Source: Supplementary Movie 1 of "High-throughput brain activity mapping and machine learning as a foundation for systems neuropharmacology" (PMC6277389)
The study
The authors hold awake, nonanesthetized zebrafish larvae dorsal-up in a microfluidic chip, image calcium signals across the brain before and after drug treatment, and use the resulting activity maps to group drugs and predict which other compounds may act against seizures.

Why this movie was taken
It belongs to setting up the pentylenetetrazole (PTZ) model used to test predicted compounds. PTZ is a noncompetitive GABA(A) receptor antagonist widely used in seizure research. Two panels, labelled in the frames: left, without PTZ; right, with PTZ. The grey signal should be the calcium indicator GCaMP5G (elavl3:GCaMP5G line; brighter when calcium rises), a proxy for neuronal activity. Larvae in the paper's imaging were 6–8 days old. The dose (5 mM in the paper's other PTZ tests), time since PTZ addition, microscope mode (probably epifluorescence) and whether both panels show the same larva are not stated for this movie. Printed clocks run from 0.0 to 58.0 s. Scale bars 100 µm.

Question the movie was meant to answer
How do calcium signals across the larval brain compare with and without PTZ, in place and over time?

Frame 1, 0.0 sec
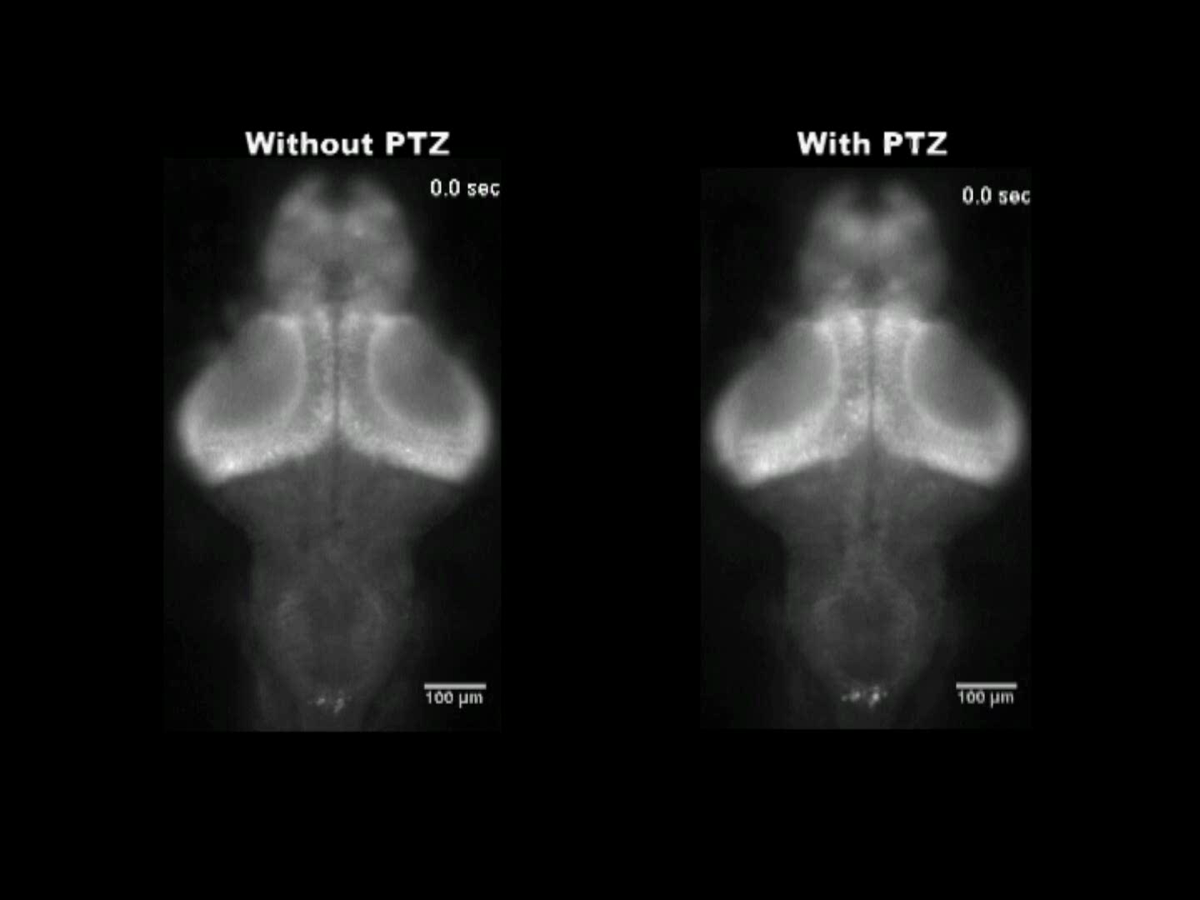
The larval brain, seen from above with the forebrain at the top, is a set of linked circuits in which GABA-releasing neurons keep excitation local and brief. The telencephalon lies in front, then the small habenular region. The two large lobes of the optic tectum follow, and the cerebellum and medulla lie behind. In each tectal lobe, densely packed periventricular cell bodies form a bright band around a dimmer neuropil, where retinal axons meet tectal dendrites. Normally GABA opens GABA(A) chloride channels and limits how far firing spreads. PTZ blocks these channels, so the experiment asks where and when activity escapes that control. GCaMP5G reports the calcium that enters firing neurons, though it responds more slowly than single spikes.

At this moment neither brain shows a generalized discharge: tectal cell layers are brightest and the hindbrain is dim in both. With PTZ, the front inner tectum and a few cells near the midline look somewhat brighter, possibly early excess activity. But one frame cannot separate firing from indicator expression, cell density or focus, so the tectum's brightness is not itself evidence of activity. A similar cluster of bright spots marks the caudal hindbrain in both panels, which would fit one larva filmed twice but does not prove it.

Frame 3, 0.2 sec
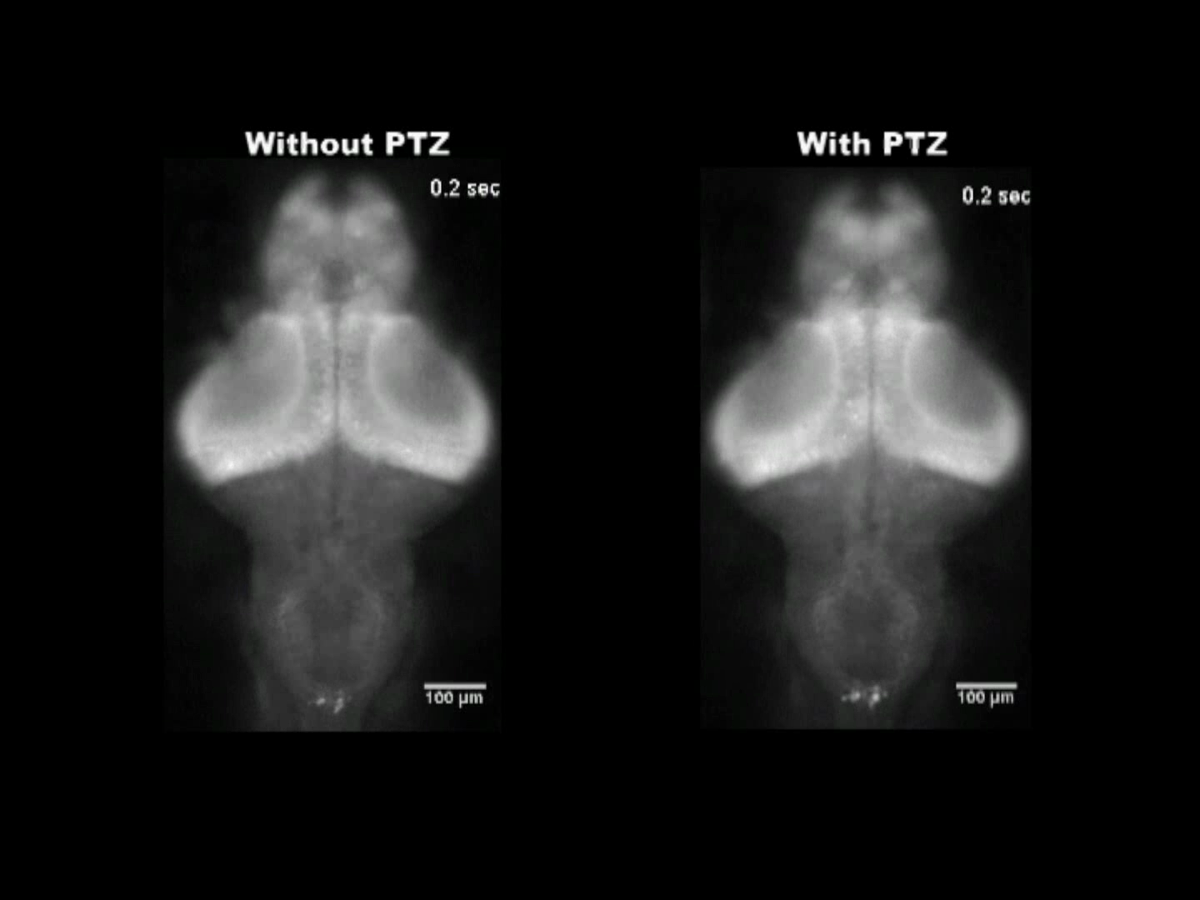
Neither brain clearly changes its activity over this first 0.2 s. The GCaMP5G signal rises by about 20% in the telencephalon, tectal neuropil, cerebellum and medulla of both brains alike, and even in the bright caudal spots. The tectal cell layers rise less, by about 4 to 14%, but only because they were already bright: in each brain the new brightness follows the old brightness wherever the tissue lies.

Neurons answering a stimulus would single out particular regions. Light onset, for example, should favour the tectal neuropil, where retinal axons excite tectal dendrites, over the medulla and forebrain. The evenness therefore points to illumination, exposure or display settling at the start of both recordings. A small visual response could still hide beneath the step, but nothing here shows it. The first moment is a poor baseline for either brain, and the step carries no information about GABA(A) block.

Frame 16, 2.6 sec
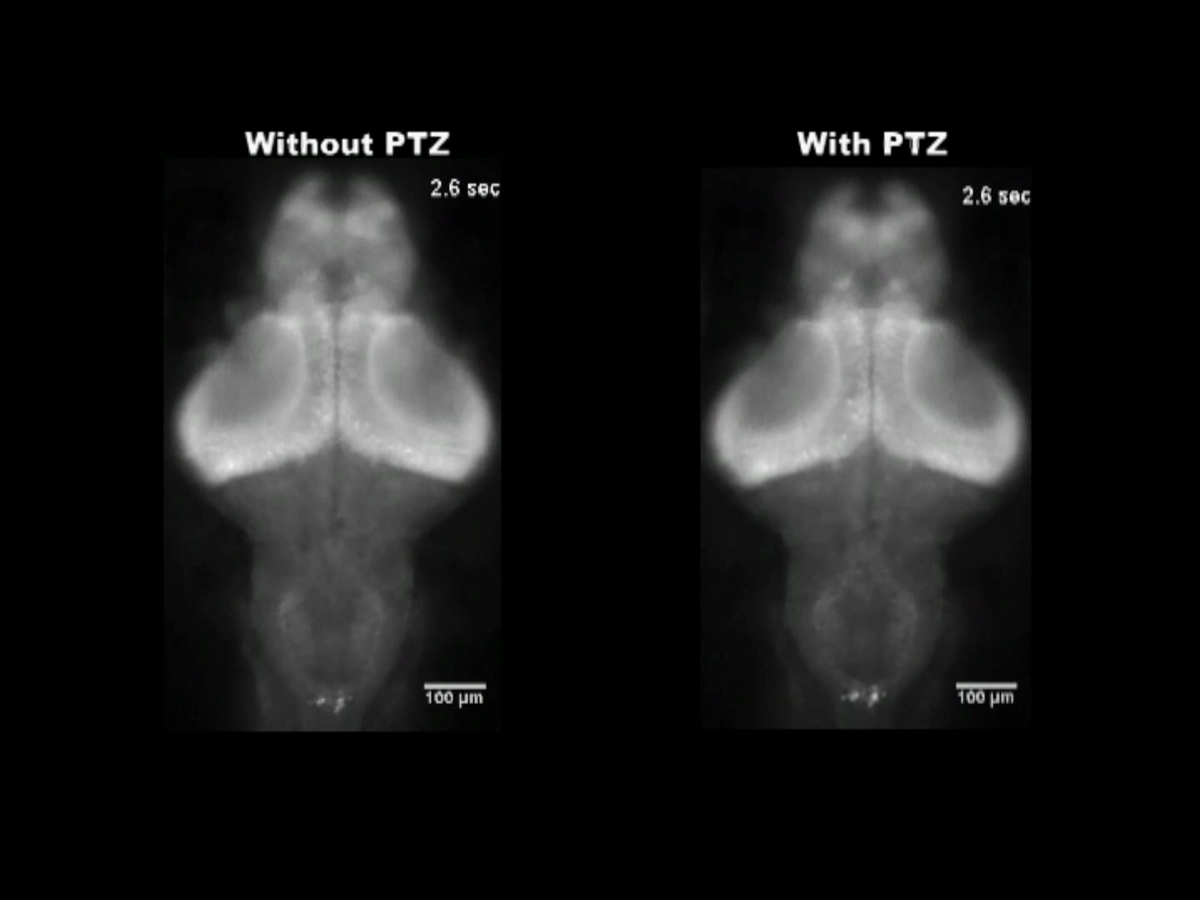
The PTZ brain grows quieter over these 2.4 s, while the untreated brain hardly changes. With PTZ, GCaMP5G falls by about 10 to 15% in the cerebellum, in the rows flanking the hindbrain midline and in most of the tectal neuropil, and by about 5 to 10% in the tectal cell layers and telencephalon. Without PTZ, the hindbrain and tectal cell layers stay within about 2%, with small drifts only in the neuropil and lateral forebrain. A lamp change or bleaching should dim regions more evenly and in both brains. The fall is therefore probably calcium being pumped out and sequestered after firing that preceded the recording, which would also explain why the front inner tectum started brighter with PTZ.

The paired habenular spots and a few cells near the tectal midline persist as the rest dims, which fits high expression or baseline calcium. With GABA(A) channels presumably blocked, activity could be expected to reverberate, yet this brain settles without a generalized discharge. Probably some inhibition remains, or spontaneous activity has not reached the threshold for spread.

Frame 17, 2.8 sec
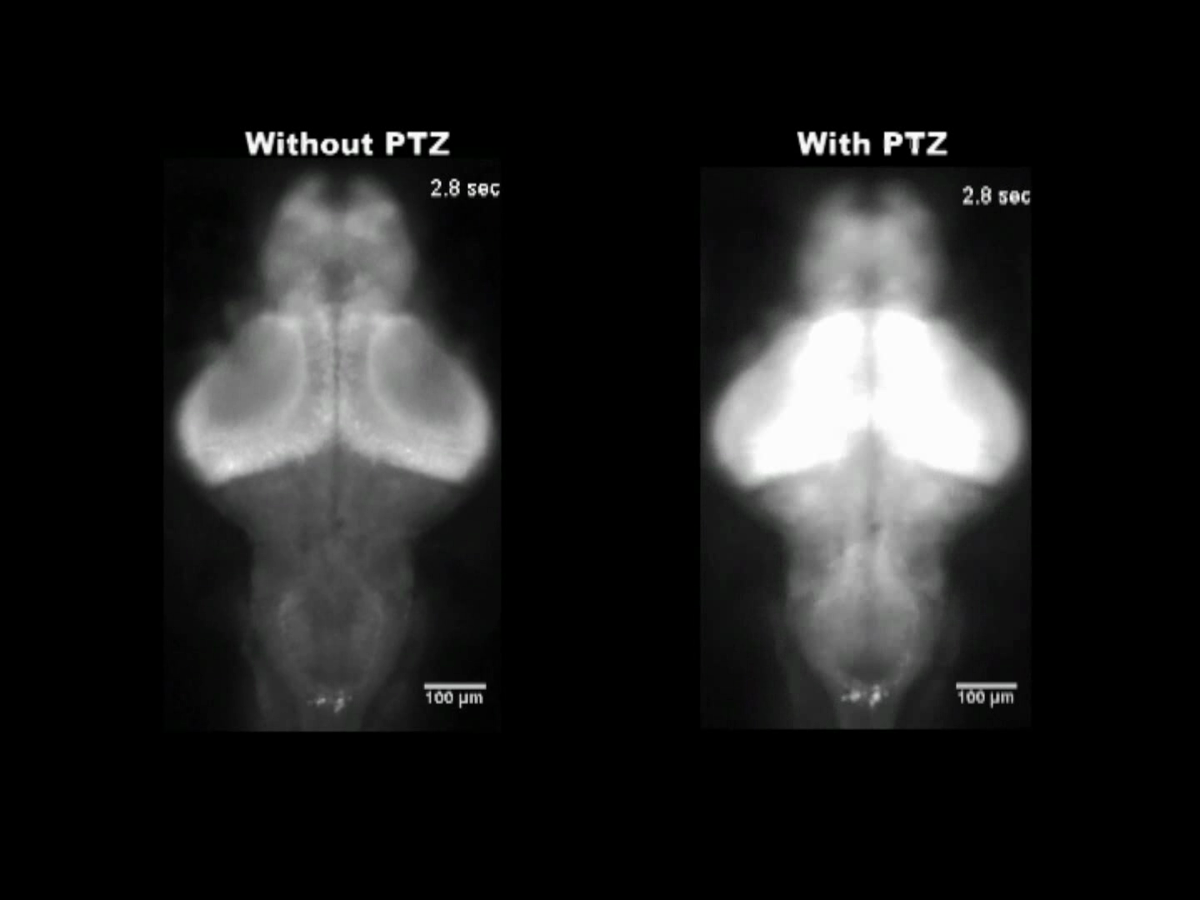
The PTZ brain breaks into a synchronous, widespread discharge, while the untreated brain shows no visible change. Within 0.2 s GCaMP5G saturates the inner and posterior cell-body regions of both tectal lobes and rises strongly in the formerly dim neuropil. The cerebellum and medulla brighten on both sides, with distinct cerebellar patches and strands flanking the hindbrain midline, so neurons there are probably recruited too rather than just lit by tectal glow. The telencephalon rises much less, and some of that could be scattered light.

With GABA(A) channels blocked, excitatory neurons probably drive one another faster than the remaining inhibition can stop them. Commissural connections or a shared input could explain why both lobes fire together. The steep rise fits a threshold being crossed, so the earlier quiet was only an interval before escape. The brain's outline holds still, which argues against movement as the cause. Where the discharge began is unresolved at this frame spacing, and clipping hides its peak.

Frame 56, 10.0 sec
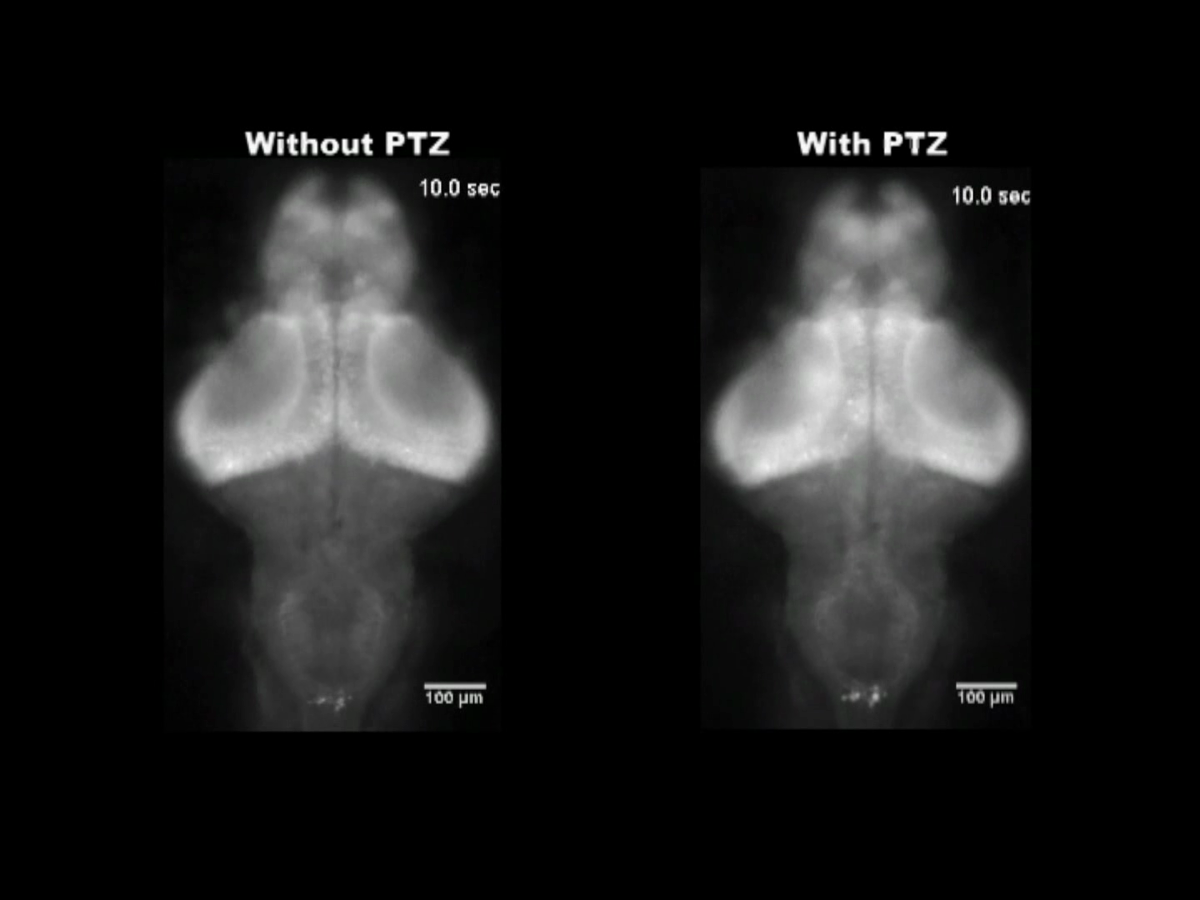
The PTZ brain ends its first discharge over several seconds, with renewed firing on the way. At 4.6 s GCaMP5G jumps again in the cerebellum and lateral medulla on both sides, by about 10 to 15% in 0.2 s, while the tectum hardly changes; the hindbrain probably fires a second volley, although a small head movement could add to it. The tectal cell layers leave saturation around 6 s, and cells flanking the hindbrain midline remain visible to nearly 9 s. With GABA(A) channels presumably still blocked, potassium currents, synaptic depression or residual inhibition may stop the firing.

Local tectal excitation returns before recovery is complete. At 7.8 to 8.0 s the posterior cell layer and neuropil of one lobe brighten, the neuropil by about a fifth, and then fade. By 10.0 s a second hazy patch has appeared farther forward in the same lobe, where cell layer meets neuropil, with a weaker rise in the opposite lobe. New firing against a falling background suggests that local excitability recovers early, and shared or commissural input may couple the lobes.

In the untreated brain, small neuropil patches brighten in one lobe from about 5 s and in the other at 8.2 s, by about 10 to 15%. They resemble the compact spontaneous tectal assemblies described in other larvae (PMC6021757).

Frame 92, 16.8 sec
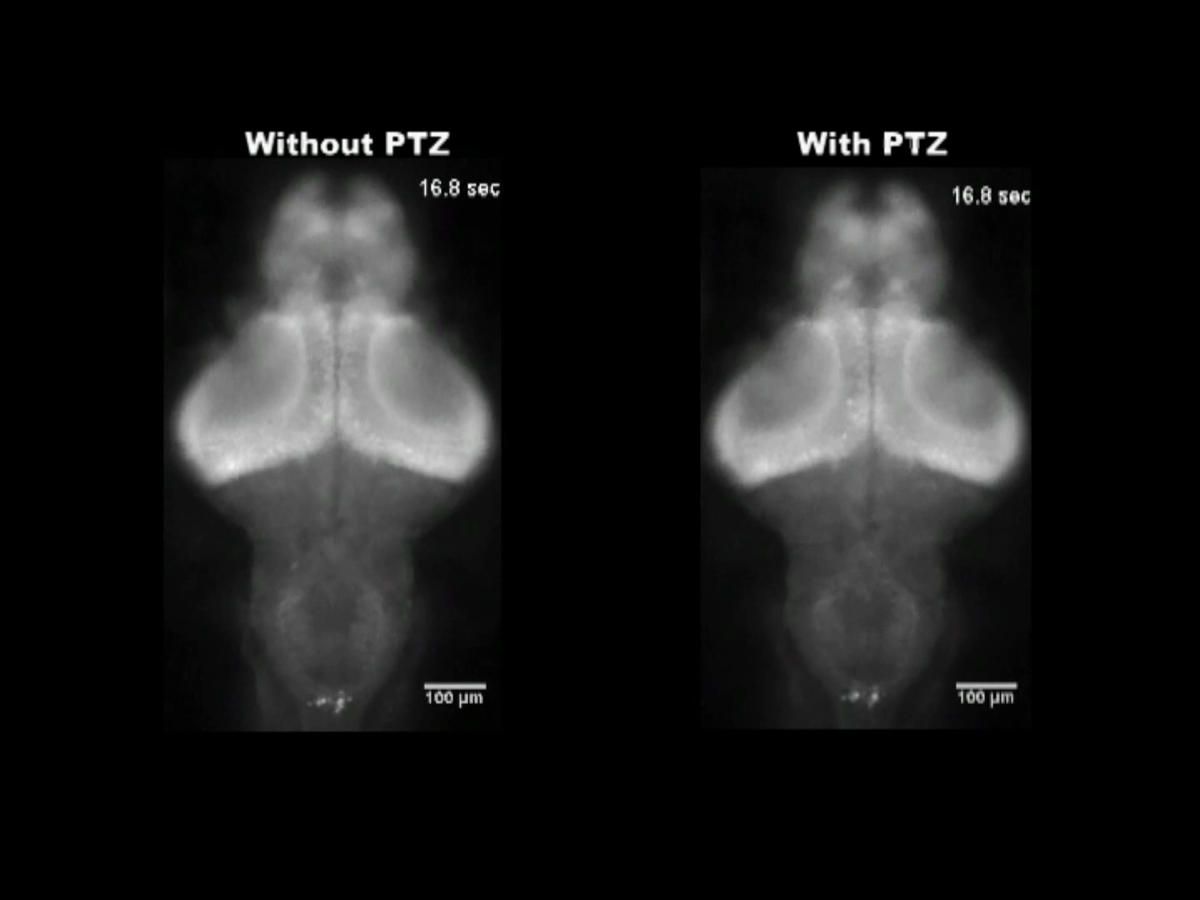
The untreated brain fires a broad burst at 10.2 s, while excitation in the PTZ brain stays local. Without PTZ, GCaMP5G rises within 0.2 s by about 70% beside the hindbrain midline, about 40% in the cerebellum and 20 to 25% in both tectal neuropils, without saturating the tectum. The hindbrain rise halves in about 0.6 s and is largely gone by 12 to 13 s, as expected if intact inhibition limits it. The image border does not shift, so focus change is an unlikely cause. In other untreated larvae, peaks shared by tectum, cerebellum and medulla accompany large tail movements (PMC5465210), so an attempted swim is likely, though the tail is not shown. One cell beside the medulla lights up with the burst and stays raised, and a neuropil patch flares in one lobe around 15 s.

In the PTZ brain, the patches at 10.0 s fade, and a new one appears at 11.2 s farther back in the neuropil of the more active lobe and dies out by about 13 s. A weaker patch follows in the opposite lobe at 14.0 s. None recruits the hindbrain visibly. By 16.8 s diffuse activity rises in both neuropils together, clearest in the posterior part of the lobe opposite the 11.2 s patch. The cell-body bands brighten little, so dendrites and axon terminals may be active without most somata firing. Whether this precedes another discharge is open.

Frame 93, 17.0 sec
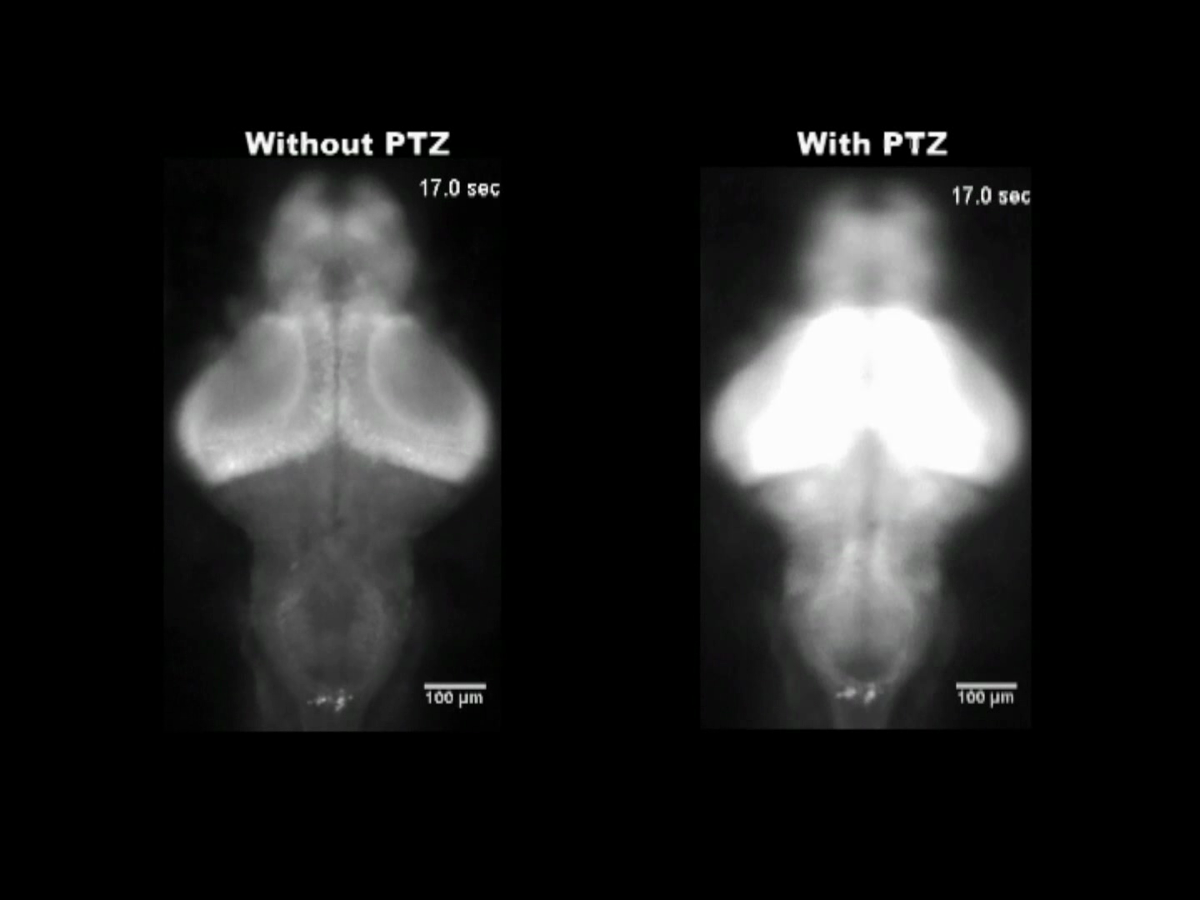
The PTZ brain fires a second generalized discharge, about 14 s after the first began, and again most of the rise fits within 0.2 s. GCaMP5G saturates the inner and posterior tectum of both lobes, including much of the neuropil, while the outer tectal margins stay below clipping. The paired cerebellar patches and the strands flanking the hindbrain midline return in much the same places, so the discharge probably recruits a fixed set of pathways. The telencephalon again rises less, partly perhaps from scattered tectal light.

The rise across both neuropils therefore came just before a discharge, whereas the earlier patches, confined to or stronger in one lobe, died out. Input reaching both lobes may have tipped a recovered network over threshold, but the first discharge showed no such haze, so it may not be required. The gap, quiet apart from these local patches, probably reflects recovery from synaptic depression or potassium-driven hyperpolarization. The untreated brain shows no matching change.

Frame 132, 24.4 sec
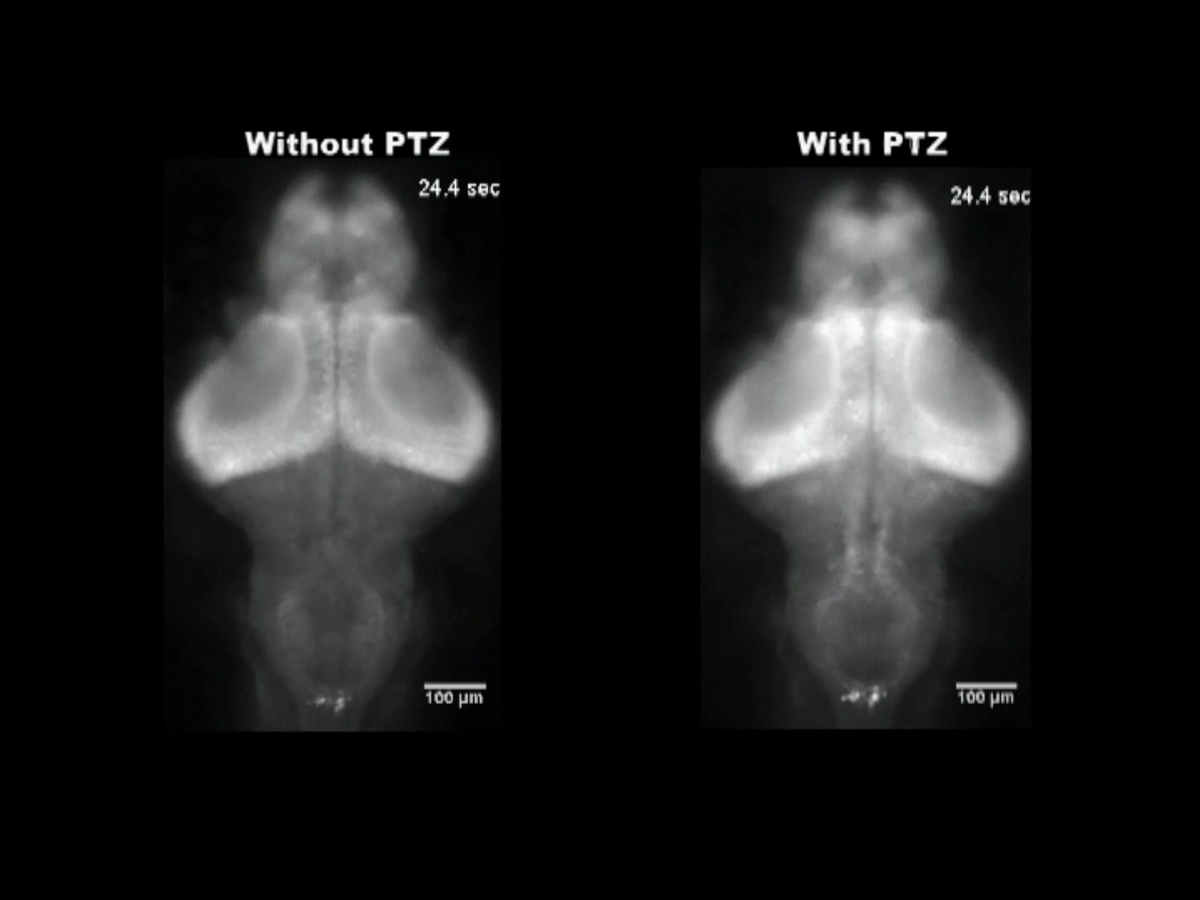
The second discharge in the PTZ brain outlasts the first: the inner tectum is still saturated at 23.0 s, 6 s after onset, whereas in the first it left saturation after about 3 s. GCaMP5G falls first in the neuropil, by about 19 to 21 s, while the cell-body layers stay clipped. The cerebellum and lateral medulla briefly brighten again on both sides at 19.6 to 19.8 s and at 21.0 s. At 22.4 s the neuropil of one lobe rises by about 9% and holds to 23.0 s, while the opposite lobe and the cerebellum keep falling. Passive calcium clearance should keep falling everywhere, so renewed firing, first in the hindbrain and then in one tectal lobe, probably prolongs the discharge. By 24.4 s the neuropil has lost about half of the excess left at 23.0 s, perhaps as potassium currents, synaptic depression or residual inhibition finally prevail.

As the glow clears, hindbrain neurons and short lateral processes stand out in two rows beside the midline. They could include reticulospinal cells that would carry the discharge toward the spinal cord, but their identity is not shown. The front inner tectum and these rows remain raised, so recovery is incomplete. In the untreated brain, the cell beside the medulla falls quiet by about 19 s and little else changes.

